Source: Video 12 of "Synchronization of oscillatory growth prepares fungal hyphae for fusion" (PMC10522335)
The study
The authors film fluorescently tagged proteins in living hyphae of Arthrobotrys flagrans, growing alone or approaching another hypha, and study how tip growth, signalling and calcium relate to hyphal fusion.

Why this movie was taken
RimA is the A. flagrans orthologue of RIM1, a Munc13-interacting protein that plays a role in linking vesicle fusion and calcium influx. The authors tagged it with mCherry at its N-terminus and expressed it from the tubA promoter, with no other genetic change or drug treatment described for this strain. Magenta is mCherry-RimA. Single panel: one hypha entering from the left. Hyphae were grown on thin low-nutrient agar and imaged by confocal microscopy with a 63x oil objective. The printed clock runs from 00:00 to 17:27, apparently min:s; the frame interval is not stated. Scale bar 5 µm. The paper does not say whether the movie itself is bleach-corrected.

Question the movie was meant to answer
Where is RimA in a growing hypha, and does its distribution or intensity change over time?

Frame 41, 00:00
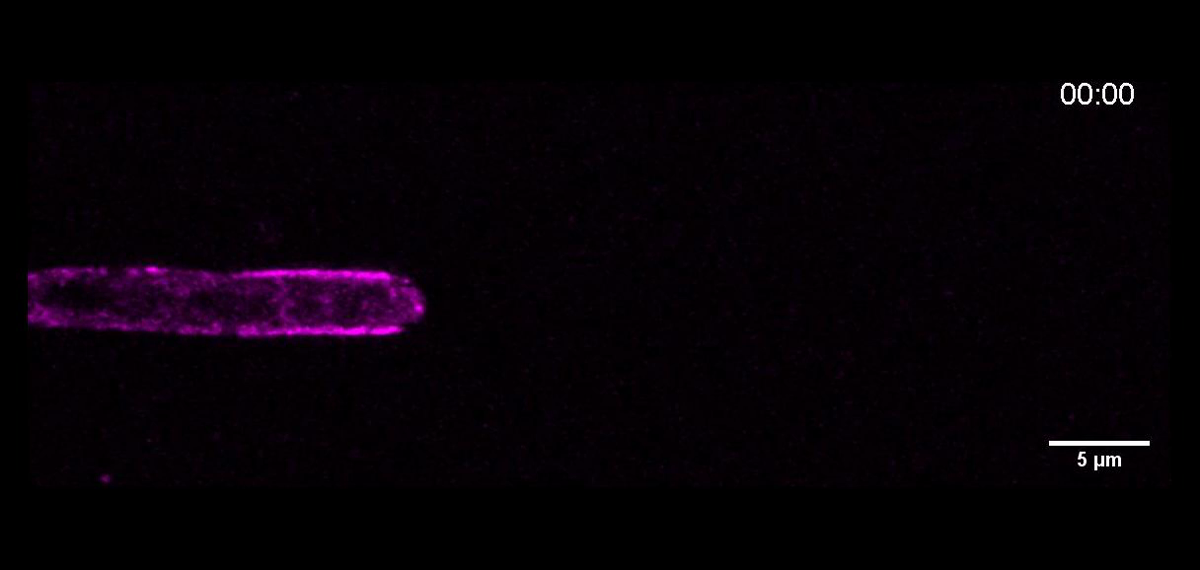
A hypha grows only at its tip: motors carry secretory vesicles forward, the vesicles gather at the apex (in many fungi as a Spitzenkörper), and their fusion there delivers new membrane and wall-building enzymes. In other filamentous fungi, pulses of calcium entry have been proposed to trigger bursts of this exocytosis (PMC4860496). In animal synapses, RIM proteins sit at release sites, where they activate Munc13 and recruit calcium channels (PMC7724145), so RimA could similarly couple calcium entry to vesicle fusion here. The movie asks whether mCherry-RimA stays in one place or comes and goes at the tip.

At the start, RimA lies mainly along the cell cortex, presumably at the plasma membrane. It is densest on both flanks in a collar that begins about 1.5 µm behind the apex and runs back to roughly 8–9 µm, then becomes thinner and patchier. The dome itself carries less RimA, apart from one compact spot at its very front, probably a vesicle cluster or an exocytic site. Fainter protein fills the cytoplasm in a mottled pattern around dark areas that are probably vacuoles or nuclei, and it is richer in the front stretch that carries the collar than further back. Since the tubA promoter drives expression, some of this may be excess protein. One frame cannot show whether the tip is growing or the apical spot is lasting.

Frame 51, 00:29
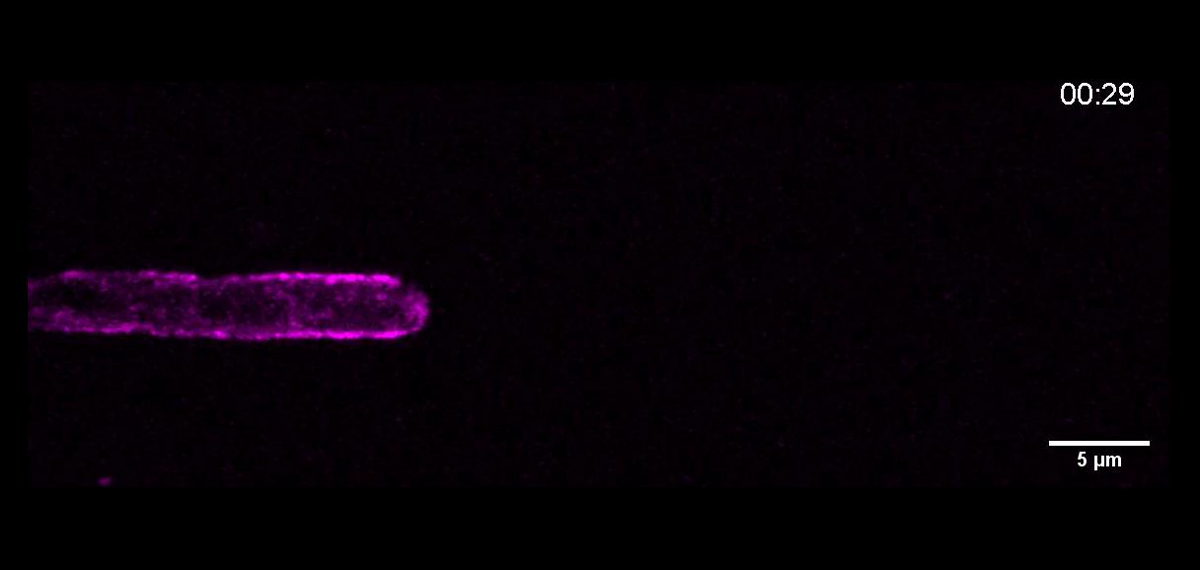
The tip is probably extending slowly, with RimA redistributing along the front cortex as it does. The apex has advanced by about 0.2–0.3 µm, close to the limit of what can be measured, so any growth rate from this interval is tentative. The flank collar persists, and its front edge on one side has moved forward by up to about 0.5 µm, so the collar seems to keep its place relative to the tip. Its rear part looks more broken, but RimA stays dense to about 7–8 µm behind the apex on both sides, so the collar has not clearly shortened.

The compact apical spot has given way to a broader crescent that joins the collar along one shoulder of the dome. That spot was therefore not a stable structure. RimA may have spread into the apical membrane as vesicles fused, or vesicles may have dispersed beneath it; a slight focus shift could also contribute. The fine cortical patches and gaps further back have rearranged too, which suggests that RimA exchanges at the cortex within half a minute.

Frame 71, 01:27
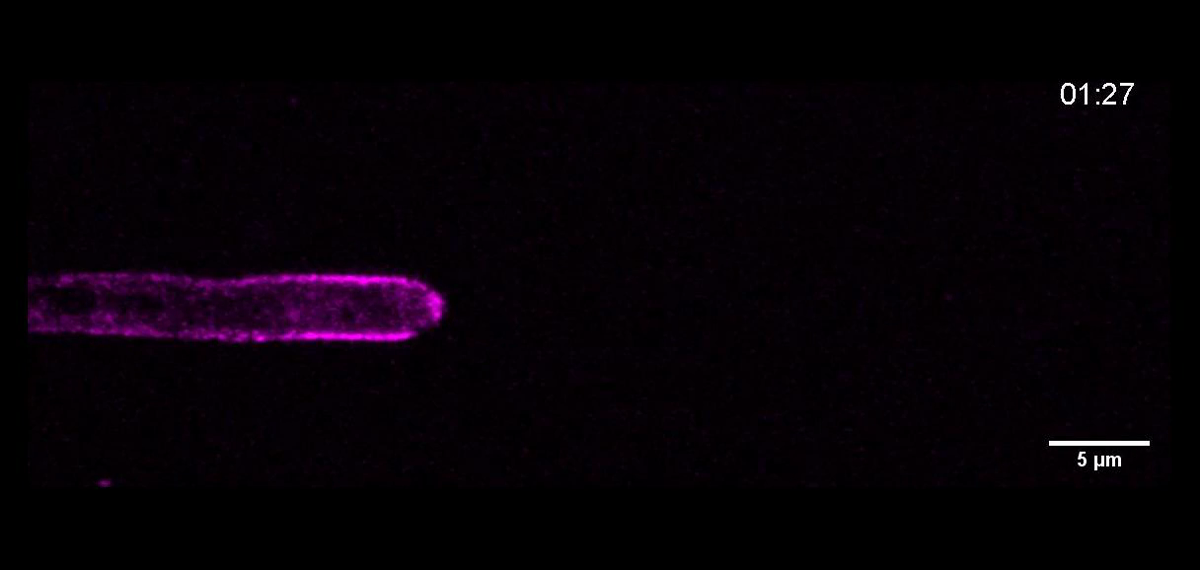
The tip is now clearly growing, which settles the earlier doubt: the apex advanced about 0.8 µm in 58 s, in similar steps. As it advanced, the collar's front edge on both flanks moved up by about 0.6 µm, so RimA must have been added where the dome turns into the side wall. The collar's rear edge has not clearly followed. RimA may bind newly formed flank cortex directly, or arrive in apical membrane left behind as the tip advances. In other fungi a collar of endocytic patches sits in this region, so RimA here need not mark secretion alone.

At the apex, the crescent first weakened as the dome became more tapered, then RimA gathered into a dense cap, with a gap separating it from one flank. This supports RimA coming and going at the front, perhaps with vesicle arrival and fusion. Samples half a minute apart cannot show a rhythm, nor does this movie report calcium.

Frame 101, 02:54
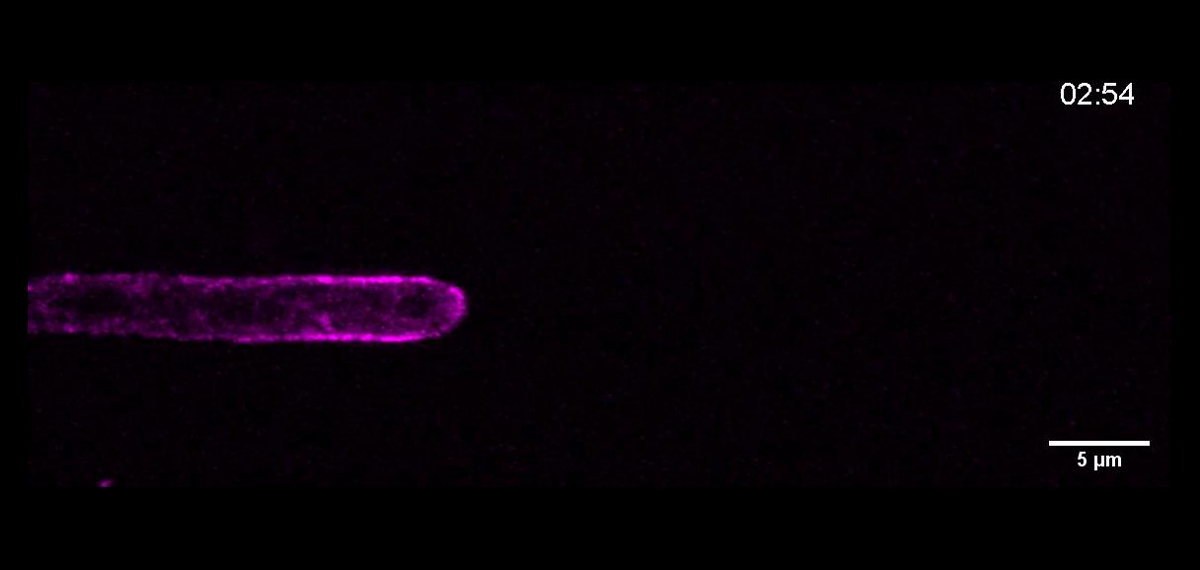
The tip keeps extending at a steady pace while RimA at its front falls and returns. The apex advanced about 1.1 µm in 87 s, roughly 0.8 µm per minute as before, in near-equal steps. The dense cap was gone within about 29 s, leaving only a faint tip point on a tapered dome for about a minute. RimA then formed a continuous crescent around a blunter dome. Apical RimA has therefore weakened and recovered again, and a tapered shape accompanied low RimA both times. Vesicles may arrive and fuse in batches, but growth did not visibly slow when RimA was low, so abundant apical RimA is not needed at every moment of extension. Focus shifts could contribute.

The collar is less symmetric than I described: on one flank its dense part moved forward with the tip, while on the other it lagged, with only thinner RimA ahead of it. This suggests that the two sides gain and lose RimA independently.

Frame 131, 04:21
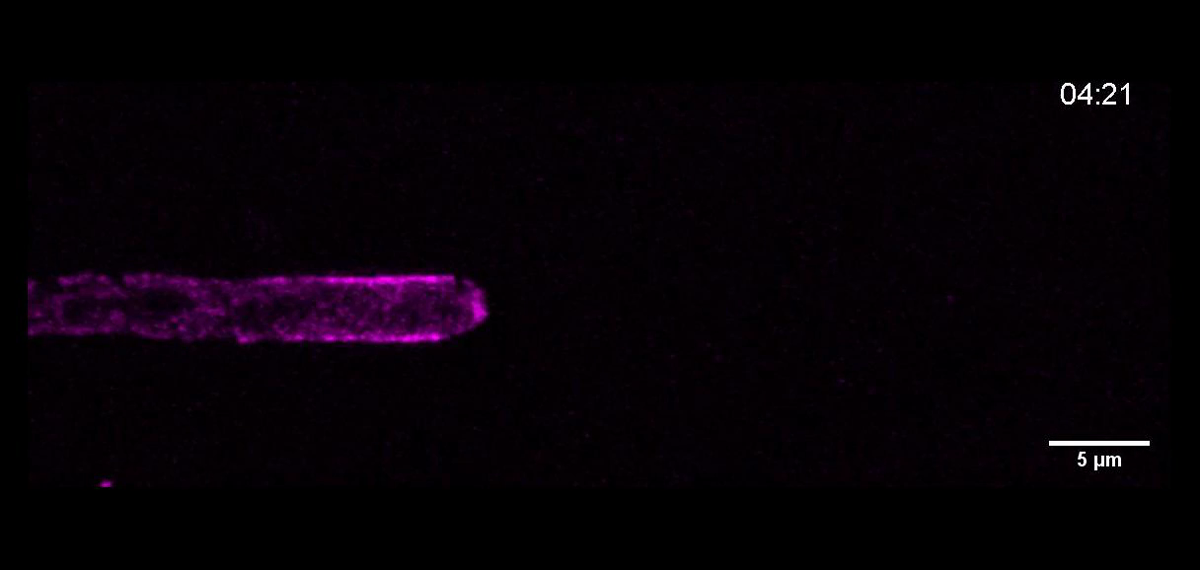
The growing tip loses and regains RimA once more without stopping. The apex advanced about 1.0 µm in 87 s (roughly 0.7 µm per minute), with no clear pause. Within 29 s the apical crescent disappeared and the dark area beneath it filled with diffuse, grainy RimA, as if some protein had left the cortex for the cytoplasm; a focus change could look similar. RimA then returned as a patchy crescent and condensed into a dense cap. This strengthens the case for repeated turnover at the tip, perhaps as vesicle batches arrive and fuse, but the sampling is too coarse to establish a rhythm.

RimA is high now although the dome is fairly tapered, so the link I drew between taper and low RimA looks weak; only RimA outlines the dome.

Both flanks' dense collars advanced at the front by about 1 µm. On one flank the dense rear also thinned, so RimA is probably lost from older cortex as it is added near the tip.

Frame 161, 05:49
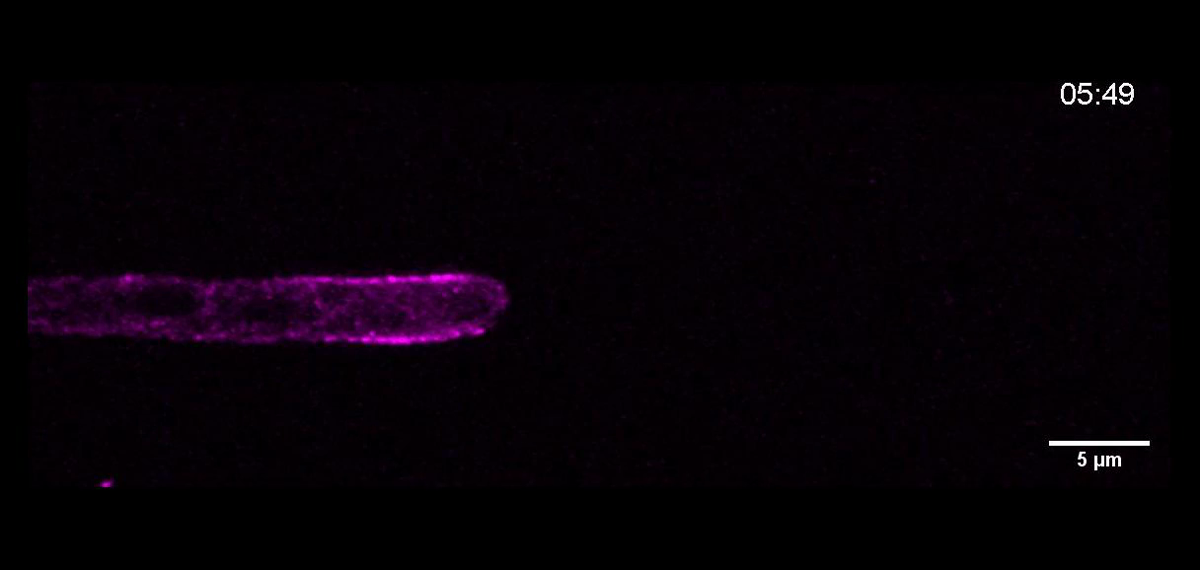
The hypha keeps extending while RimA leaves the apex again, and the dome has begun to lean toward one flank. The tip advanced about 1.0 µm in 88 s (roughly 0.7 µm per minute), and by 05:49 the apex sat about 0.4 µm off its earlier axis, with a longer, sloping shoulder on the opposite side. The dense cap had become a weak, ragged patch within 30 s. RimA then spread into a moderate crescent around the dome, and now only a thin, continuous outline remains. The first step of growth was less than half the length of the next, but the weak, ragged RimA at 04:51 makes the tip hard to place, so growth cannot be tied to the cap.

The gap that separated cap from flank has closed on the side the dome leans toward. On the opposite flank, RimA has advanced around the dome's shoulder, by more than the tip itself moved, while the rear of that collar thinned in places. The collar is therefore probably renewed at its front and lost behind, as earlier notes suggested. RimA may have spread sideways from the apex as vesicles fused, or bound the shoulder directly from the cytoplasm; the movie cannot separate these.

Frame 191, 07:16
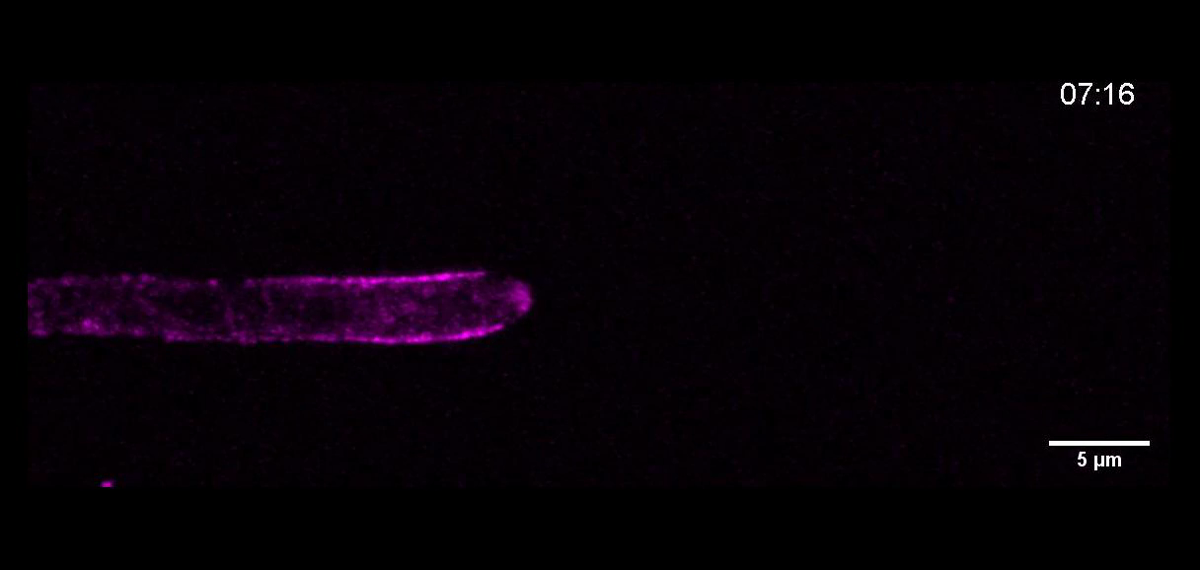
The tip has rebuilt its RimA cap while still extending, so the loss of the cap in the last interval was another low phase. The apex advanced about 1.2 µm in 87 s (roughly 0.8 µm per minute) with no clear pause. Within 29 s a narrow point with a compact RimA spot projected from the dome, and RimA curved inward from both flank collars to its base. By 06:47 the spot had grown into a cap, which is still dense now. Vesicles probably gathered at a small focused site and then fed a wider patch of exocytosis, though a focus change could exaggerate the narrowing.

The gap between cap and one flank has reopened, on the side toward which the dome was already leaning: its collar now stops abruptly 2.5–3 µm behind the apex, while the opposite collar reaches to about 1.7 µm. Both collar fronts have moved up by about 0.6–0.8 µm overall, but one drew back briefly before advancing, so RimA does not simply ride forward with the tip. Cap and collar are probably supplied partly independently.

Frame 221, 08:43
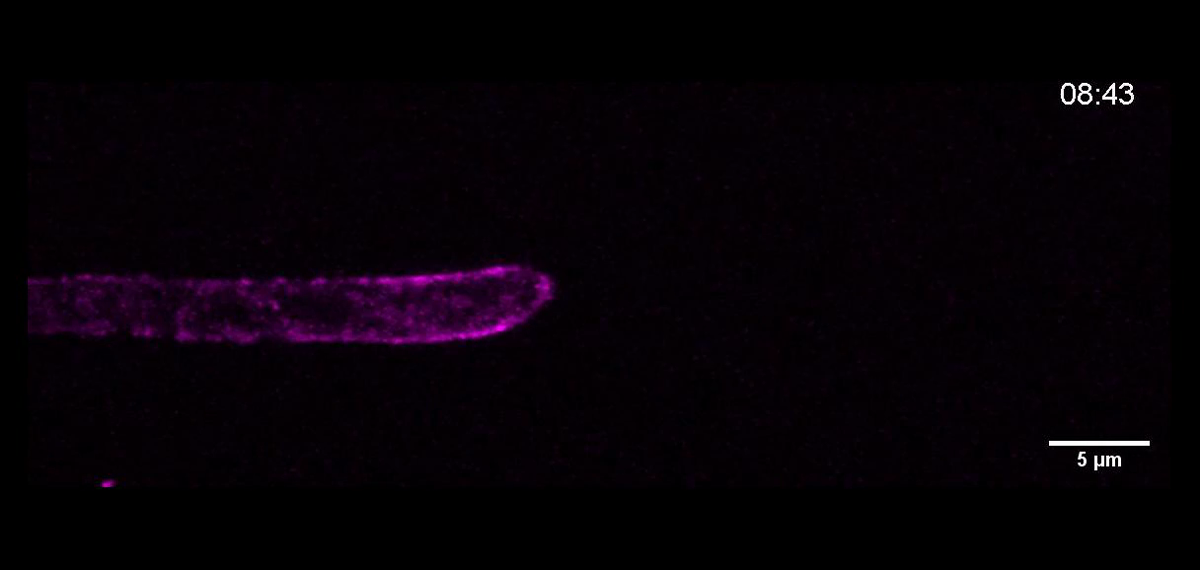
The hypha keeps extending and is now turning more sharply toward the flank whose collar stopped short at 07:16, the side its dome already leaned to at 05:49. The apex advanced about 1.1 µm in 87 s (roughly 0.75 µm per minute) without a clear pause and ended about 0.5 µm further to that side, leaving a short shoulder there and a long, sloping one opposite; the axis of the front few micrometres now tilts by about 11°. The dense RimA cap shrank and tilted within 29 s, became a faint, ragged nub by 08:14, then returned as a thin crescent around the off-centre apex. In Candida hyphae a displaced Spitzenkörper goes with growth toward that side, although its position does not always predict direction (PMC4371639), so vesicle delivery has probably moved sideways here; whether RimA leads or follows is unclear.

The gap on that flank has closed again. RimA formed a dense patch on its shoulder at 08:14, then joined the dome's outline, advancing about 1.8 µm, further than the tip, while the collar's rear grew patchier. This supports renewal at the shoulder rather than passive carriage, although movement during scanning may have distorted the patch.

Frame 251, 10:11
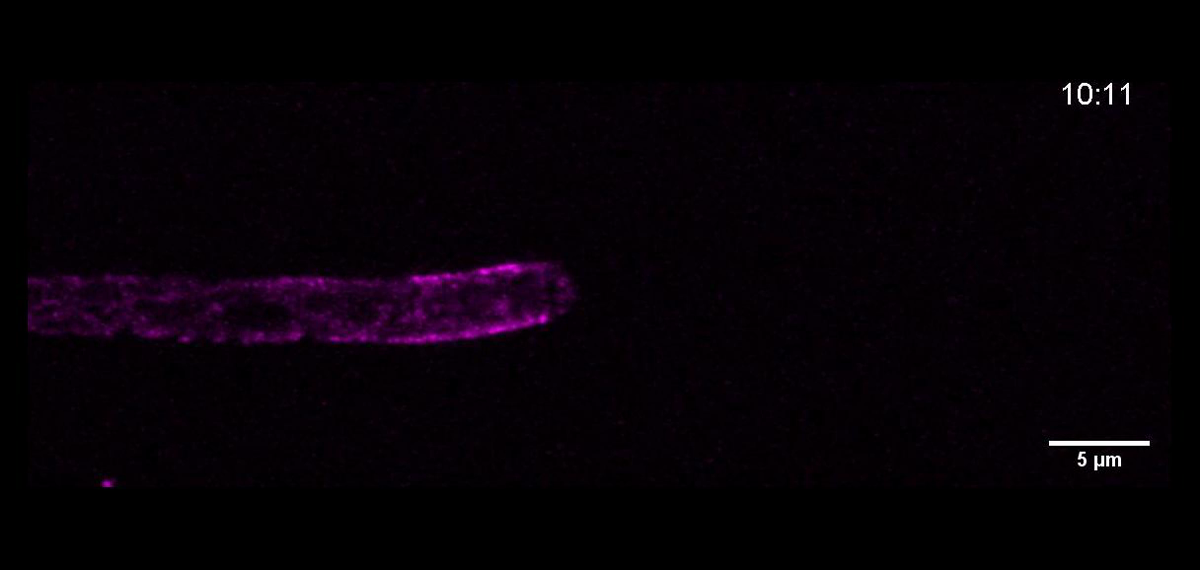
The hypha keeps growing, but its turn has not gone further: the tip has become a blunter, more symmetric dome centred on a tilted new axis, now about 9°. The apex advanced about 1.0 µm in 88 s (roughly 0.65 µm per minute), and its sideways position shifted back only about 0.2 µm. Vesicle delivery has therefore probably recentred rather than continuing to move toward one flank.

Apical RimA faded to a ragged nub by 09:12, returned as several small patches by 09:42, and is weak again now. Growth continued in each of these steps, and the last was at least as large as the others, so strong apical RimA still does not appear necessary for extension. The gap beside the leading flank reopened within 29 s and has since partly filled.

That flank's collar now also has a sharp rear edge, roughly 2 µm further forward than before. This fits RimA leaving older cortex as the tip advances, perhaps by unbinding or endocytosis, though cortical patches change so fast that one such edge may be a passing pattern.

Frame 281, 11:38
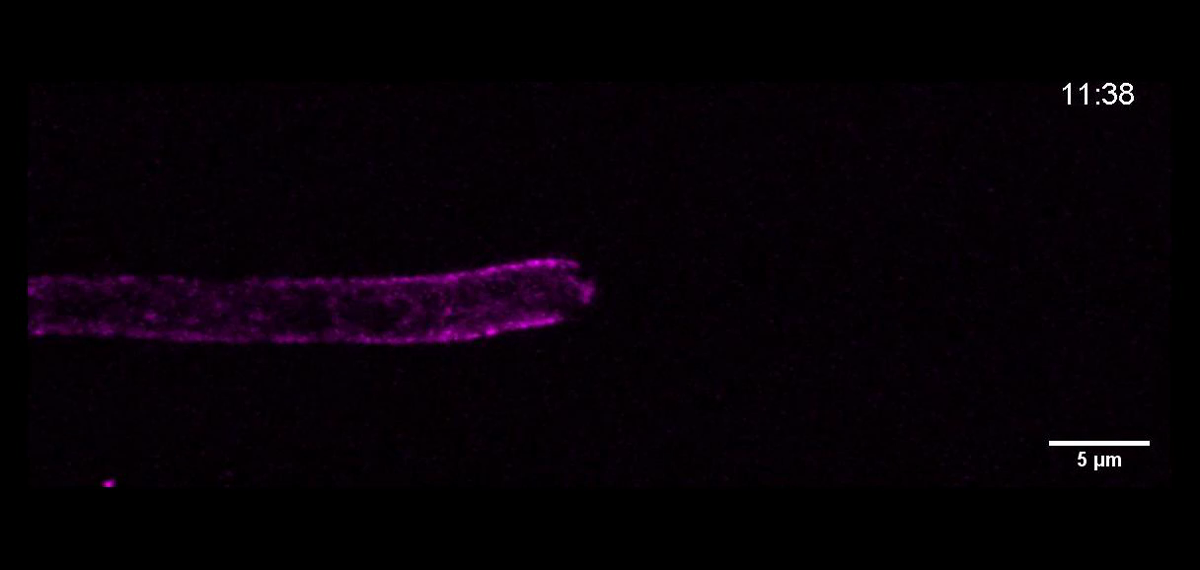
The hypha keeps extending without further turning, while RimA at its tip changes from a broad outline to a single focused spot. The apex advanced about 1.1 µm in 87 s (roughly 0.7 µm per minute); the first step looks shorter than the other two, but RimA was so faint at the apex then that the tip is hard to place. RimA formed a weak crescent across the blunt front by 10:40. At 11:09 a rounded RimA patch lay just behind a thin apical outline, and it is now a compact spot projecting from the dome, cut off from both flank collars. A vesicle cluster probably gathered beneath the apex and then reached the membrane. A similar focused point came before the cap at 06:47, though a focus change could exaggerate both.

The leading flank's dense RimA spread forward by about 1.3 µm by 10:40, far more than the tip moved, again favouring addition over carriage. That collar's sharp rear edge blurred within 29 s, so it was a passing pattern and says little about how fast RimA is lost behind.

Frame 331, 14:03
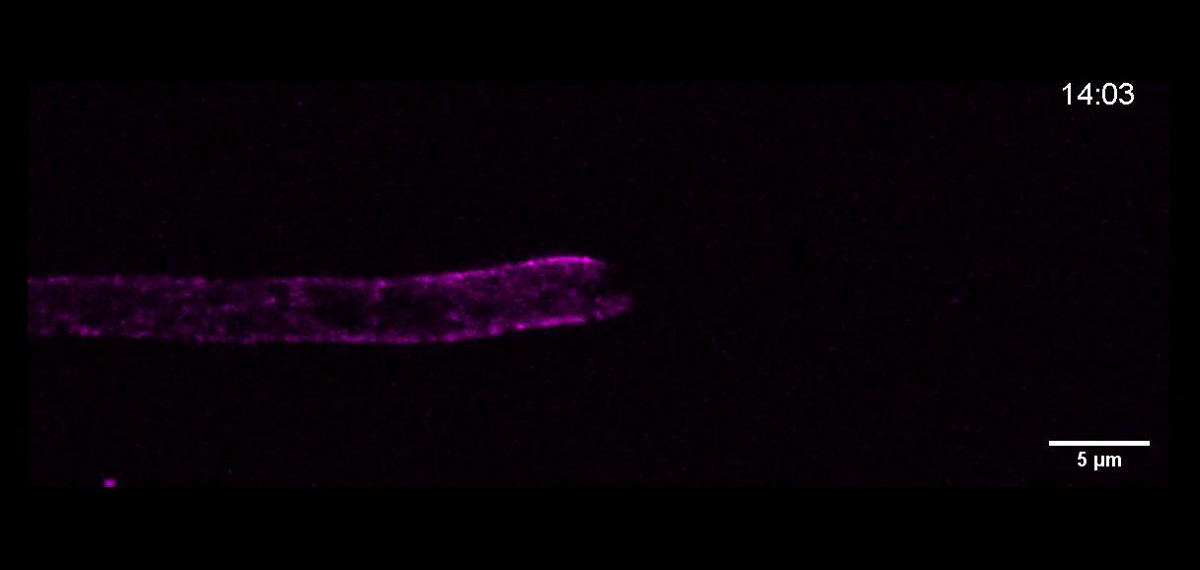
The hypha keeps extending, and its growth axis is bending back from the earlier turn. The apex advanced about 1.6 µm in 145 s (roughly 0.65 µm per minute). The tilt of the front few micrometres fell from about 8° at 11:38 to about 5° at 13:05 and close to the hypha's original direction at the end, as the flanks curved round to run straighter. Vesicle delivery is therefore probably recentring on a new, straighter axis. RimA itself lies about 0.7 µm toward the flank opposite the earlier turn, mostly from the last 29 s, but it is now only a weak, narrow lobe and the unlabelled dome beside it may hide the true outline. In that step it moved mainly sideways, which leaves the forward growth uncertain.

The compact spot had dispersed by 12:07, leaving grainy RimA beneath a faint blunt dome. RimA then gathered into a dense cap by 13:05, shrank to a projecting spot by 13:34, and weakened into the lobe. A spot can therefore vanish without growing into a cap, or follow one, so the spot-to-cap order I proposed is not fixed. Repeated vesicle gathering and fusion could still explain the turnover, though focus shifts may contribute.

Both collar fronts advanced about 1.1–1.4 µm, slightly less than the tip, leaving gaps.

